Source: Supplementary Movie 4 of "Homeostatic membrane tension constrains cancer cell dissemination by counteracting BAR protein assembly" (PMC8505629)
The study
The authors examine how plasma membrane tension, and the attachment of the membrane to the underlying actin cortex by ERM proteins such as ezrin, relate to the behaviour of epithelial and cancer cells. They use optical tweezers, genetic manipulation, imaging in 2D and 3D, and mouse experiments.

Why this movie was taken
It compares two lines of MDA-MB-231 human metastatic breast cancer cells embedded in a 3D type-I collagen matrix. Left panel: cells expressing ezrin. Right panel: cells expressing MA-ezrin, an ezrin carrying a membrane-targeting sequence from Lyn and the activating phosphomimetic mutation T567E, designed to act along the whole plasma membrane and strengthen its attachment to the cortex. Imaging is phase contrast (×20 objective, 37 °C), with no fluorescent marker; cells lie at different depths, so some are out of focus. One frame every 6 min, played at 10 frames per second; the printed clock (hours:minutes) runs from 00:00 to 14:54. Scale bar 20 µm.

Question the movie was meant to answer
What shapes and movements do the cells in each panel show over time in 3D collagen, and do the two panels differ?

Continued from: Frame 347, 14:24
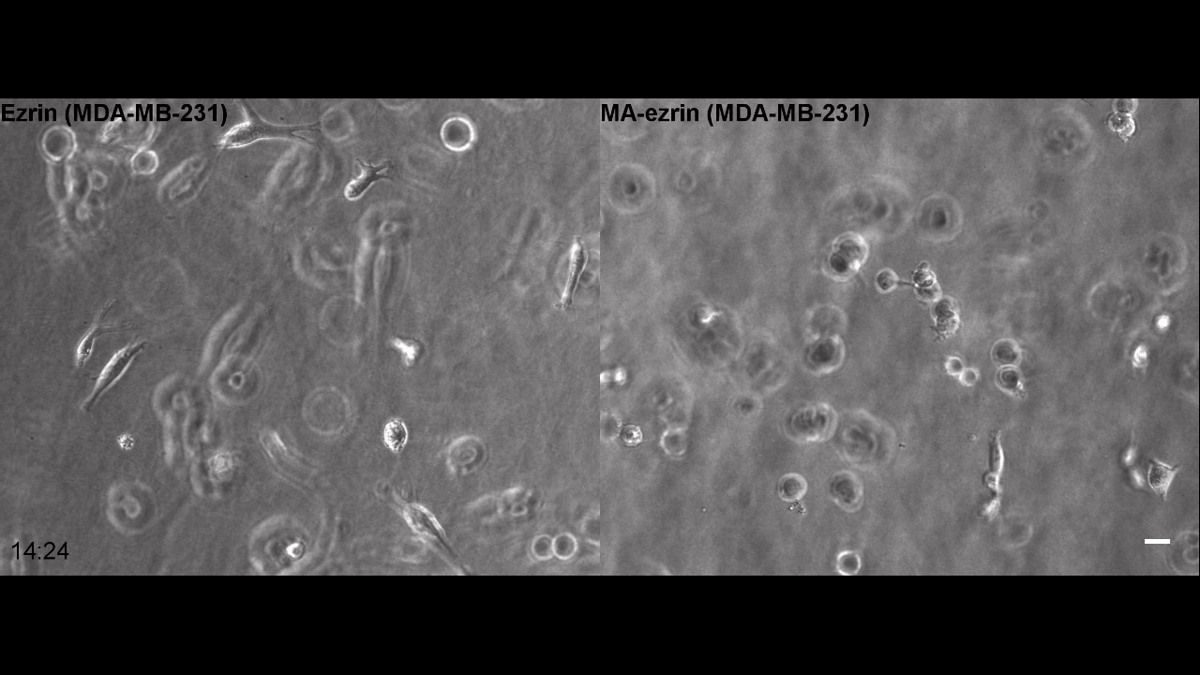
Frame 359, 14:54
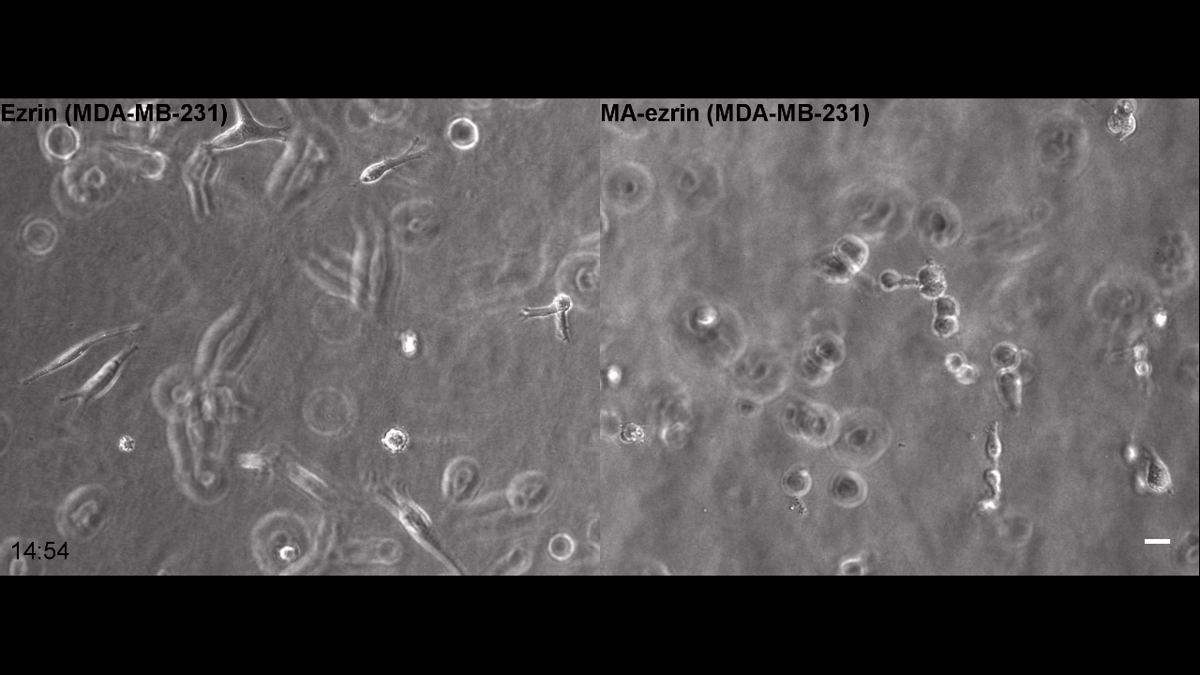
Ezrin cells are still choosing and losing axes as the movie ends. The forked cell at the far edge withdraws one arm by about 14:36 and straightens into a spindle of roughly 100 µm by 14:48, its opposite tip advancing about 45 µm: actomyosin probably drew in the losing arm while the opposite front gripped collagen. Near the panel boundary the change runs the other way, as a spindle collapses to a round body by 14:42 and keeps two arms at a wide angle. The blebbing granular cell rounds up, so declining health remains possible.

MA-ezrin cells remodel in place. The late spindle shortens by 14:30 into two close bodies, so two overlapping cells may have contributed to its apparent length. The cell that became lobed at 14:24 is two equal halves by 14:30–14:36, supporting division. A paired cell tapers by 14:48, and the thin intercellular process persists. Over nearly 15 h, MA-ezrin cells were mostly round with short-lived protrusions and little travel, yet some divided, consistent with uniform membrane attachment restraining productive migration more than general viability, though this movie measures neither tension nor adhesion.

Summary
MDA-MB-231 cells typically invade collagen by extending an actin-rich front, gripping fibres through integrins and pulling the rear forward with actomyosin. Ezrin tethers membrane to cortex, so its distribution could determine where protrusion is possible.

At 00:00 the ezrin population already included spindles, while MA-ezrin cells were almost all round. Ezrin cells then cycled through extension, branching, recoil and re-polarisation. A spindle exceeded 140 µm by 06:24, and its far process, still a thread at 06:36, was gone by 06:42. Another cell's body moved about 50 µm by 07:30 as its rear was drawn up. A rod-shaped cell shuttled about 45 µm each way between 08:06 and 09:18. Between 12:00 and 12:48 a folded cell lost one arm and followed the other for about 65 µm. Some ezrin cells stayed round.

MA-ezrin cells mostly remained round and in place. Exceptions formed a 60 µm spindle by 01:54, tails around 10:54–12:00 and more protrusions after 13:42, but these usually shortened without carrying the body far. About five cells probably divided (04:06, 07:06, 07:36, 10:12 and 14:24); several other doublets were touching cells turning in depth.

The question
The panels differ clearly in shape and movement. Many ezrin cells elongate, branch, turn and travel tens of micrometres, whereas most MA-ezrin cells stay round, form short or transient protrusions and move little. After correction for drift, the image of the cell-containing areas stayed far more alike over 1 h in MA-ezrin (correlation 0.55) than in ezrin (0.21), and over 5 h (0.32 against about zero), while cell-free background differed much less between panels. The frames at 00:00, 05:36, 08:06, 12:00 and 14:54 show the contrast in shape; 07:00–07:30 and 12:00–12:48 show the movement. The difference is not absolute: some ezrin cells stay round, and MA-ezrin cells can elongate.

The descriptive question is therefore answered clearly for these two fields, without replicates. The cause is only partly addressed: the pattern fits stronger membrane attachment, but tension, adhesion and ezrin levels are not measured.

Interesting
First, MA-ezrin cells start protrusions but rarely sustain or travel with them, so attachment may limit persistence or traction more than initiation. One clear tail loss, at 06:18, was followed by division and was probably mitotic rounding, so not every retraction counts. In fibroblasts, active T567D ezrin sped migration, especially when it gathered at the rear [PMC7013973], which suggests that where ezrin acts matters. I am moderately confident of the pattern, less of the cause. Protrusion lifetimes scored outside mitosis, traction imaging, and a linker recruited acutely to front, rear or the whole membrane would test this.

Second, ezrin cells often lose whole processes within one or two frames but regrow them more slowly, and one arm of a forked cell usually wins. This suggests sudden adhesion failure under tension, with the better-gripped arm setting direction. I am fairly confident of the recoil, less of the mechanism. Imaging paxillin, myosin and fibres, then cutting one arm by laser or inhibiting myosin, would test it.

Third, a granular ezrin cell is studded with bleb-like bumps from the first frame to the last, yet keeps changing shape and shifting position. It may use bleb-based, amoeboid-like motility, which dense collagen favours in this line [PMC11327030], or be slowly declining; my confidence is low. Membrane and actin reporters with a viability dye would distinguish these.

